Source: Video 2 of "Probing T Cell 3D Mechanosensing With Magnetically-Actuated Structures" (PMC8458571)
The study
The authors place naive CD4+ T cells from mouse spleen on arrays of flexible silicone (PDMS) micropillars coated with activating antibodies (anti-CD3 and anti-CD28). They vary pillar rigidity through the PDMS formulation, or with a magnetic field acting on nanoparticle-loaded pillars, and test how the cells respond.

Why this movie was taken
It is one of a pair of live recordings, one on Soft and one on Hard arrays, used to trace pillar movements under a single cell. This one is the Hard (H) array: Sylgard 184 PDMS, estimated spring constant 1.34 nN/µm, with no nanoparticles and no magnetic field. It is a single greyscale panel showing the pillar tops; pillars were coated with fluorescent streptavidin (AlexaFluor 568), so the bright spots are pillars. No separate cell marker is described for this movie. Pillars are 6 µm tall and 1 µm wide, in a hexagonal array with 2 µm centre-to-centre spacing. Frames are 15 s apart over about 30 min; clock in MM:SS. Scale bar 5 µm.

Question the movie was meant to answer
Do pillar tops move when a T cell interacts with a Hard array, and if so which ones, when, and in which direction?

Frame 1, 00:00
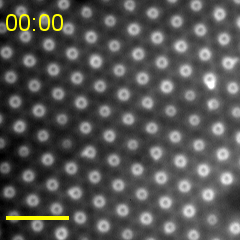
A naive CD4+ T cell tests an activating surface mechanically as well as chemically, and here the pillars report its pull. Anti-CD3 engages the TCR complex and anti-CD28 supplies costimulation. In other studies of T cells on such substrates, this signalling drives actin polymerisation that spreads the cell, while actin flow and myosin contraction pull on the engaged receptors. On pillars, the cell can also push protrusions down between the posts and grip their sides, so it meets a three-dimensional surface. Each post bends like a small spring: at 1.34 nN/µm, a 0.1 µm tip displacement means roughly 130 pN. The Hard array therefore asks whether one cell can generate enough force to move these tips, and whether it draws them inward or pushes them outward.

At the start, the pillars show no obvious cell-driven bending. The streptavidin-labelled tops keep near-regular hexagonal spacing, with no cluster leaning toward a common centre. Their ring shape probably reflects coating around the pillar edge. A few tops carry bright lumps or tails, probably aggregated coating, and brightness varies between posts, so neither should be read as force. Because the cell is unlabelled, this frame cannot show whether it has already landed; it gives only a reference lattice for later displacements.

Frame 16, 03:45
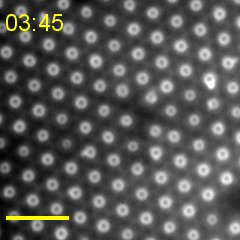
The T cell has engaged the array and is exerting force, so a naive cell can move even Hard pillars. Four neighbouring tops near the centre now splay away from the space between them. The largest displacement is about 0.5 µm, roughly 0.7 nN; the other three move about 0.2-0.4 µm, or 0.3-0.5 nN. The lattice was essentially intact until about 01:30. The first tops to move then shifted back and forth by 0.1-0.25 µm between frames, and most of the lasting spread came after 03:00. This jitter suggests intermittent pushes or grips rather than steady loading. Distant pillars hold still, ruling out stage drift.

Outward bending suggests that the cell is mainly pushing, probably by wedging an actin-driven protrusion or part of its body between the posts. The force is not purely outward, though: from 02:00 the post just beyond one splayed top leans inward by about 0.1-0.15 µm, up to 0.2 nN, so some pulling probably accompanies the push. Darkening between the splayed tops does not show where the cell is, because the label sits on the pillars and an area darkens when they lean away; dark areas also border the posts gathered inward in the paired Soft recording.

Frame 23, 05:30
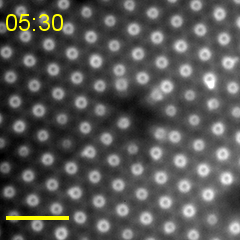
The T cell's outward push strengthens in a burst rather than a steady climb. From 03:45 to 05:00 the splayed pillars mostly fluctuate around their positions. Between 05:00 and 05:30 all four bend further: three tops now sit about 0.8-1.0 µm from rest, or 1.1-1.3 nN each, and the fourth about 0.5 µm, or 0.7 nN. Force is also reaching more pillars: the three tops beyond the fourth each lean outward by about 0.35 µm, while another bordering the gap hardly moves. The outer post that had leaned inward is back near rest.

The nearly radial splay favours the cell driving more of its body between the posts, probably through actin polymerisation and cortical pressure, although pulling from outside remains possible. The gap also darkens, but departing labelled tops could cause that by themselves. The three most bent tops blur, with haze toward the gap, as expected for tilted posts. They nearly touch their outer neighbours, so contact may soon limit bending and make spring-based forces underestimates. No sustained inward contraction is visible yet.

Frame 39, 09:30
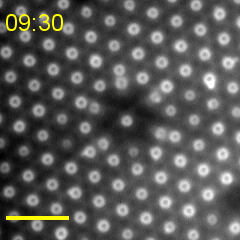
The T cell now appears to have enveloped one pillar and to be pushing its six neighbours outward. The former fourth splayed top partly springs back: it relaxes from about 0.5 to 0.3 µm off rest by 06:00, then eases to about 0.2 µm. Meanwhile the tops beyond it bend further away, mostly by 07:30: two go from about 0.35 to 0.8 µm (roughly 1 nN each), and the lower-displaced neighbour from about 0.35 to 0.7 µm before settling near 0.6 µm (0.8 nN). The earlier three stay about 0.8-0.95 µm out, one having eased slightly.

The central pillar was probably pushed from one side until the cell extended past it, probably by actin-driven protrusion, largely balancing the load. Its recoil while its neighbours lean away on both sides makes wedging more likely than pulling from outside, though the cell is unlabelled and the widening dark gap alone cannot show it. From 07:30 the ring largely holds: the cell sustains its push, but several tops now nearly abut outer neighbours, which may cap bending. No inward contraction follows; the central pillar's recoil is relaxation, not pull.

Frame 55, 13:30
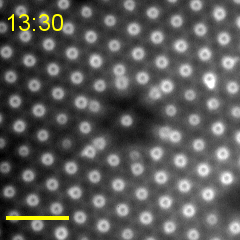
The T cell keeps pushing outward and now loads the ring around the enveloped pillar more evenly. Since 09:30 four of the neighbours each lean out by about another 0.2-0.35 µm, while the other two barely change. All six tops now sit roughly 0.9-1.1 µm from rest, or 1.2-1.5 nN each. They creep there over the four minutes, unlike the burst at 05:00-05:30, and the central pillar keeps only its small lean of about 0.2 µm, as expected if pushes on it nearly balance.

This slow gain probably reflects continued actin-driven filling of the space between posts, with cortical pressure spreading the load, though the unlabelled cell could also be pulling from outside. The lowest-bent top in the earlier ring dims as it leans, consistent with its tip tilting out of focus.

Most bent tops now appear to meet their outer neighbours, yet those neighbours have not moved measurably, so little force is being passed on. Adhesion between touching posts could still help hold the splay. No inward contraction appears.

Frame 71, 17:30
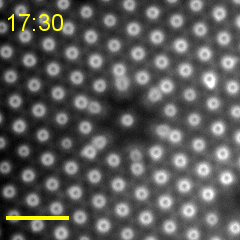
The T cell now holds its push rather than building it: the slow gain seen up to 13:30 has stopped, and load eases slightly on one side. All six neighbours of the enveloped pillar stay splayed, still carrying roughly 1 nN each. Two adjacent tops on the side facing the brighter part of the array drift back toward the gap by about 0.1-0.15 µm, a loss of some 0.15-0.2 nN each, mostly after 15:30. The other four shift by 0.1 µm or less, and the central pillar stays upright.

A plateau this long suggests that the cell body occupies the space and cortical tension and actin turnover balance the elastic posts, although adhesion between touching posts could also hold the splay. The small return is probably local relaxation, since a coordinated contraction should draw in the whole ring.

One correction: the lowest top has brightened again, as have distant upright pillars, so its earlier dimming probably reflected focus at least as much as tilt.

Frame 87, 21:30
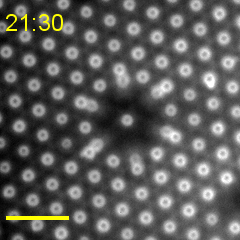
The T cell ends its plateau and pushes harder on every side, so it had not reached its limit. All six neighbours of the enveloped pillar bend out by another 0.2-0.35 µm, to about 1.1-1.3 µm from rest, or roughly 1.5-1.8 nN each if the posts still act as simple springs. Most of this gain comes gradually after 19:00, and it includes the two tops that had eased back. Two second-ring posts lying between the bent pairs also begin to lean out, by about 0.1 µm. The central pillar stays nearly upright.

A ring-wide expansion points to a shared driver, probably more cell body or actin-rich protrusion squeezing between the posts, though the unlabelled cell could also be gripping and pulling from outside. Brighter haze on the gap side of several tops fits steeper tilt.

One correction: apparent contact with outer neighbours did not cap bending as I suggested. The bent tops now overlap them in the image, yet those neighbours barely move. Adhesion between posts alone cannot explain this renewed displacement.

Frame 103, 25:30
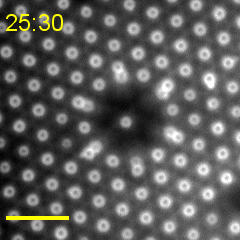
The T cell keeps expanding between the posts, and its load spreads further into the second ring. All six neighbours of the enveloped pillar bend out another 0.2-0.35 µm, to about 1.4-1.6 µm from rest, nominally 1.9-2.1 nN each. The gain is mostly gradual, but between 22:15 and 22:45 one top slips sideways around its outer neighbour, probably an elastic slide past the post it was pressing on.

Three of the overlapped outer neighbours now lean outward by about 0.2 µm (0.25 nN) and the other three by about 0.1 µm, so forces calculated for the tops pressing on them omit part of the load. All six second-ring pillars between the overlapping pairs are also out, three by about 0.2 µm and three by about 0.1 µm. No bent top touches these, so the cell itself is probably reaching them, which again favours pushing from within.

After 23:30 the enveloped pillar drifts from about 0.15 to 0.35 µm off rest, away from the slipped top, suggesting slightly uneven load around it. The ring shows no inward contraction.

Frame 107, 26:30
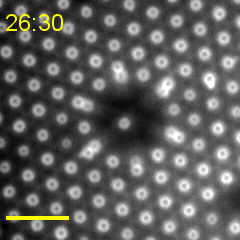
The T cell's push becomes less balanced, and the pillar it surrounds now bends too. This pillar leans steadily another 0.15 µm in the direction it was already drifting, so it sits about 0.5 µm off rest, a net load of about 0.65 nN. Over the same minute, pillars on the opposite side move outward. Two first-ring tops gain about 0.1 µm, the second-ring post between them gains about 0.1 µm, and the two outer neighbours they overlap are shoved slightly further. Elsewhere the splay mostly holds, with shifts of 0.05-0.08 µm at most, while distant pillars stay still.

Posts separating on either side of the same widening space suggest that the cell is driving more of its volume there, probably by local actin-driven protrusion. Traction directly on the enveloped post could also tilt it, and with the cell unlabelled this cannot be excluded. One leaning post is not contraction: the ring itself does not draw inward.

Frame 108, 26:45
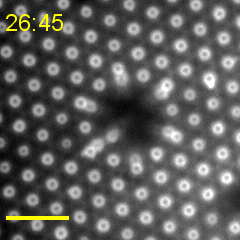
The T cell abruptly loses the balanced grip around its enveloped pillar and drives that post aside. In 15 s the pillar continues along its earlier lean but jumps about 1.4 µm, ending roughly 1.9 µm off rest, nominally 2.5 nN. Its smeared tip fits steep tilt, and distant posts stay still.

All six first-ring tops spring back about 0.15-0.25 µm, each shedding roughly 0.2-0.3 nN. Outer and second-ring posts also return, mostly by about 0.1-0.2 µm.

Probably the cell portion between this pillar and the ring post it now approaches thinned or withdrew, leaving the rest unopposed. The clear space has closed there and remains open opposite. By pushing the pillar to its edge, the cell could consolidate into one space and relieve pressure all around. Contraction could also explain ring-wide inward movement, but all six tops remain bent well outward, so partial unloading is likelier. Without a cell label, direct traction on the central post remains possible.

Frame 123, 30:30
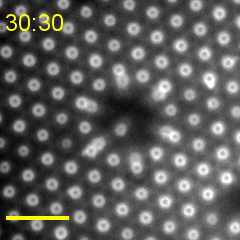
The T cell now eases its push, on the enveloped pillar and, at first, on the ring. That pillar creeps back about 0.9 µm, to roughly 1.0 µm off rest, cutting its nominal load from 2.5 to 1.4 nN. It does so in steps: half of the return comes by 27:30, it pauses near 1.4 µm until 28:45, then it yields again to about 1.05 µm by 30:00. The ring settles inward by about 0.15 µm on average by 28:00 and then holds, still bent about 1.05-1.3 µm, while distant posts stay still.

A freed elastic post should snap back within one frame, so this slow, stepped return suggests that the cell still braces it and yields gradually, probably as protrusions retract or cortical pressure falls. The one-sided arrangement I proposed at 26:45 was therefore not a stable consolidation.

Not every inward movement is relaxation. Four of the six overlapped outer neighbours pass their rest positions and end about 0.1 µm toward the cell, 0.1-0.2 nN each. They had been upright under similar overlap earlier, so something now pulls on them: probably adhesion to the recoiling tops that had pressed on them, or the cell gripping them directly. The ring itself shows no pull past rest.

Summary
A naive T cell on anti-CD3/anti-CD28-coated pillars can load them through receptor-coupled actin and by pushing its body or protrusions between them. The cell is unlabelled, so bending is the main evidence here. The lattice is nearly at rest until about 01:30, when a few tops begin to jitter. By 03:45 four neighbouring tops splay outward, and a burst at 05:00-05:30 pushes three of them to 0.8-1.0 µm. The fourth relaxes partly while the tops beyond it bend, so the cell has probably surrounded that pillar and by 09:30 pushes out all six of its neighbours. The load creeps up to 13:30, holds to about 17:30, then climbs again after 19:00. By 25:30 the ring is 1.4-1.6 µm out (nominally 1.9-2.1 nN each) and second-ring pillars move. At 26:30-26:45 the surrounded pillar jumps about 1.4 µm aside and the ring partly recoils. By 30:30 the pillar has crept back to about 1 µm and the splay has eased, but the ring stays bent by 1.05-1.3 µm.

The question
Yes, Hard pillar tops move. The movers are one pillar and its six neighbours, plus outer and second-ring posts later by about 0.3 µm or less, while distant posts stay still. The ring bends outward from about 02:00-02:30 onward (clear at 03:45, complete at 09:30, greatest around 26:30). The central pillar moves mainly sideways at 26:45. Most inward motions are returns toward rest. The exceptions are small: one outer post leans in by 0.1-0.15 µm at 02:00-03:45, and four outer posts end about 0.1 µm inside rest after 26:45. No ring-wide pull past rest appears. In the paired Soft recording tops instead gather inward, but two single cells cannot show that rigidity sets the direction. The movie answers which, when and direction clearly for this one site. It answers only partly how the cell does it: pushing from within fits best, but without a cell label or an uncoated control, outside pulling and antibody dependence remain untested.

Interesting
The cleared space reaches about 6 µm, about the size of a naive T cell, so the cell body, perhaps with its nucleus, may be sinking between posts. Darkness there is weak evidence, since it also borders vacated sites in the Soft recording. Direction and size differ from earlier pillar work, where mouse CD4+ T cells pulled centripetally with about 200 pN per pillar [PMC4753286]. Outward body pressure has precedent: rounding mitotic cells push pillars with 3-15 nN [PMC4696517], and a central actin pool in dendritic cells pushes surroundings apart [PMC12307229]. Confidence is moderate. Image membrane and nucleus in 3D, and inhibit Arp2/3 or myosin II: loss of splay only with Arp2/3 inhibition would favour actin-driven wedging.

The surrounded pillar leans slowly, jumps within 15 s, then returns in steps over minutes. The jump is certain. That a balanced hold failed, and that the cell then braced the post, is a moderately confident guess. Outer posts dragged inside rest suggest that touching posts may stick. Film LifeAct and membrane at subsecond intervals, and ablate the cell: an instant snap back would show that the cell, not post adhesion, slows the return.

Outward loading comes as burst, plateau and renewed climb. It could reflect successive signalling episodes or mechanical yielding of the cell or nucleus; confidence in either is low. Record calcium alongside pillar motion in many cells, and compare with anti-CD3/anti-CD28-free adhesive coatings.

